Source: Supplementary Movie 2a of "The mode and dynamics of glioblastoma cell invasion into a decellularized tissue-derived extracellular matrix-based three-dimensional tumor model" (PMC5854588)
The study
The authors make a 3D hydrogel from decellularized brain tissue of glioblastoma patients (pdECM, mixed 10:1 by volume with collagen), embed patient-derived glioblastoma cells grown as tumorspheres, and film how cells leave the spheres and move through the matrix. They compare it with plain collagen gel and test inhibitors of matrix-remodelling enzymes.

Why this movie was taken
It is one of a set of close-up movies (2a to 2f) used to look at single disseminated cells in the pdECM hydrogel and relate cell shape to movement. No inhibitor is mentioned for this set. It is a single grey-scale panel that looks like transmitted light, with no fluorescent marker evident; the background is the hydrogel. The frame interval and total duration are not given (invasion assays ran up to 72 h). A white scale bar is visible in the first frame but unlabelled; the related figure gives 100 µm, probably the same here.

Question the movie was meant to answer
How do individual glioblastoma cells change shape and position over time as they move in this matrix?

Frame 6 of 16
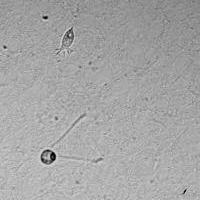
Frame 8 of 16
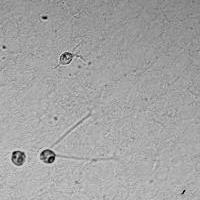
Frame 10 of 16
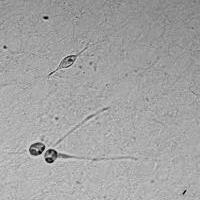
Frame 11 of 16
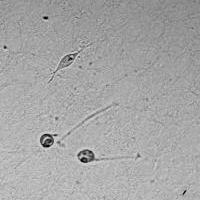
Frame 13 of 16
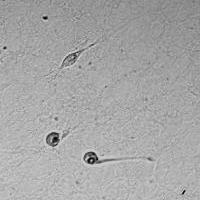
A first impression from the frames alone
The soma's stopping places coincide with nodes left earlier by the pausing process tip. Seen: the growing tip shows a knob or kink about 55-60 µm from the soma in frames 5-7. A small swelling stays at nearly the same gel position in frames 7-10 while the process grows past it. When the soma jumps (10 to 11), its front edge stops almost at that node and stays there through frame 13. Later the tip forms a swelling in frame 13, and in frame 16 the soma sits on about that site. Inference: tip pauses may build adhesion sites, or mark tight mesh or fibre crossings, that later set the length of each somal step. Jump size would then be set many frames ahead instead of at the moment of contraction. This goes beyond the notes' 'filled base, fixed tip' rule. It rests on one cell and two coincidences, and distances assume a 100 µm bar.

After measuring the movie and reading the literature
A tumour cell slows at a gel landmark
In one brain tumour cell, a fixed bulge on its long thin arm sat on a faint line already visible in the gel, and the cell body later jumped forward and slowed at that spot; this happened in one of four steps examined, so it does not show that such spots set step length.

What cannot be settled comes first. These films have no adhesion marker, no fibre or depth channel and too few cells, so whether gel landmarks set step length is untested. The pattern fits 1 of 4 long moves in three movies, and 0 of 3 other movies opened repeat it in full.

A glioblastoma cell in brain-derived gel sends out a long thin process, waits, then shifts its body along it. The first reader proposed that the pausing tip leaves nodes and the body later stops at them.

One node is real. From frame 7 to frame 10 a dark bulge stays within about half a pixel in x and one in y, while the process end grows some 27 px further. The process bends there. Between frames 10 and 11 the body jumps about 44 µm and its front lands half a pixel from the bulge. It then creeps some 6 px past it over two frames, so it slowed and did not stop dead.

The rest is weak. The tip slowed but never stopped at the node. The second match compares the body's centre, not its front, with a swelling seen in one frame, and falls in the last frame, so no stop is shown. A tip knob at x 138 was passed over. Allowing front or centre within 5 px, 39% of the path would count as a hit.

Measurement added one thing. A faint oblique line with a speck crosses the track at the node in frames 1-4, before the process arrives, and again in frame 16. The patch correlates 0.78 before and after (control 95th percentile 0.52), and ridge strength along the tested path is about double background only there. This test was chosen after seeing the line. In frame 6 the tip lies along it. So the process probably caught on something already in the gel, and the body was drawn up to it. That last step is inference: depth is unknown, a camera blemish is not excluded, and the speck did not clearly move at the jump.

In Movie 2b the body lands near a knob at the end of its process, about 6 px to the side; in 2c it runs to near the tip; 2d shows no comparable step.

The paper's Figure 5A shows this cell as saltatory and the text says the protrusion adheres before the cell relocates, but it reports no nodes or stopping sites. The nearest work opened is a model in which a protrusion binds a matrix node and pulls the body forward. What remains is one suggestive filmed example of a known kind of movement.

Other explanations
1. Coincidence, with step length set by contraction, slack or frame sampling: about 35%. For: one event, 39% chance coverage under the flexible rule, inconsistent matching, second stop unobserved, no full repeat. Against: the front is 0.5 px from the node, at the only strong gel feature found on the tested path.
2. Steric block by a fibre or narrow pore without adhesion: about 15%. For: the soma front rests by the feature in f11-13. Against: the knob formed on the thin process well before the body came, and the body later passes within one frame.
3. The swelling is only gel texture or an artefact: below 5%, counted outside the split above. Against: depth is -38 to -51 in f6-10 and -16 to -20 in f1-4.
4. A neuron-like dilation just ahead of the body: fits the filled process base in f10, not the node 38 px ahead of the soma edge.
5. Contact with the third cell in f9-10 triggered the jump: could explain timing, not landing place; not tested.

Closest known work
Nearest: PMC7480866 (opened in passages), a simulation in which a finger-like protrusion adheres to an ECM node and contraction pulls the cell forward. Same idea; differs in being a model where the tip binds, whereas here the process grew past the node. Left as new: a single filmed example in which the node outlasts tip growth and the body later slows at it.
PMC5854588 (source, opened): same cell, saltatory steps and adhesion statement; no nodes or stop sites.
PMC3062553 (opened in passages): migrating neurons have a dilation just ahead of the soma that holds adhesion proteins; in drug-treated examples its position later becomes the cell rear. Differs in cell type, and that swelling is proximal.
PMC5532600 (opened): review of neuronal dilation, said not to be found in other migrating cell types.
PMC10605924 (opened): tumour protrusions grip collagen by integrin α2β1 and pull the body through basement membrane.
PMC11082118 (opened): integrin/CD44 motor-clutch migration of glioblastoma in brain tissue.
PMC5809563 (opened): U251 glioblastoma on suspended fibres; no hit for crossing, pause or stop.
PMC11790904 (abstract only): process extension raises membrane tension and triggers somal translocation in neurons; timing, not landing site.

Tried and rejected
Drift as cause of the fixed node: rejected with debris and a nearby speck. Swelling as gel texture only: rejected, depth about doubles or more. Tip stop at the node: not seen. Tip knobs in general as predictors of stops: not testable here, 82% of the path is a hit at 5 px. Matrix pulling at the jump: no clear speck shift. Full repeat in 2b, 2c, 2d: not found. Not runnable: adhesion or fibre imaging, node ablation, many-cell randomised stop sites.

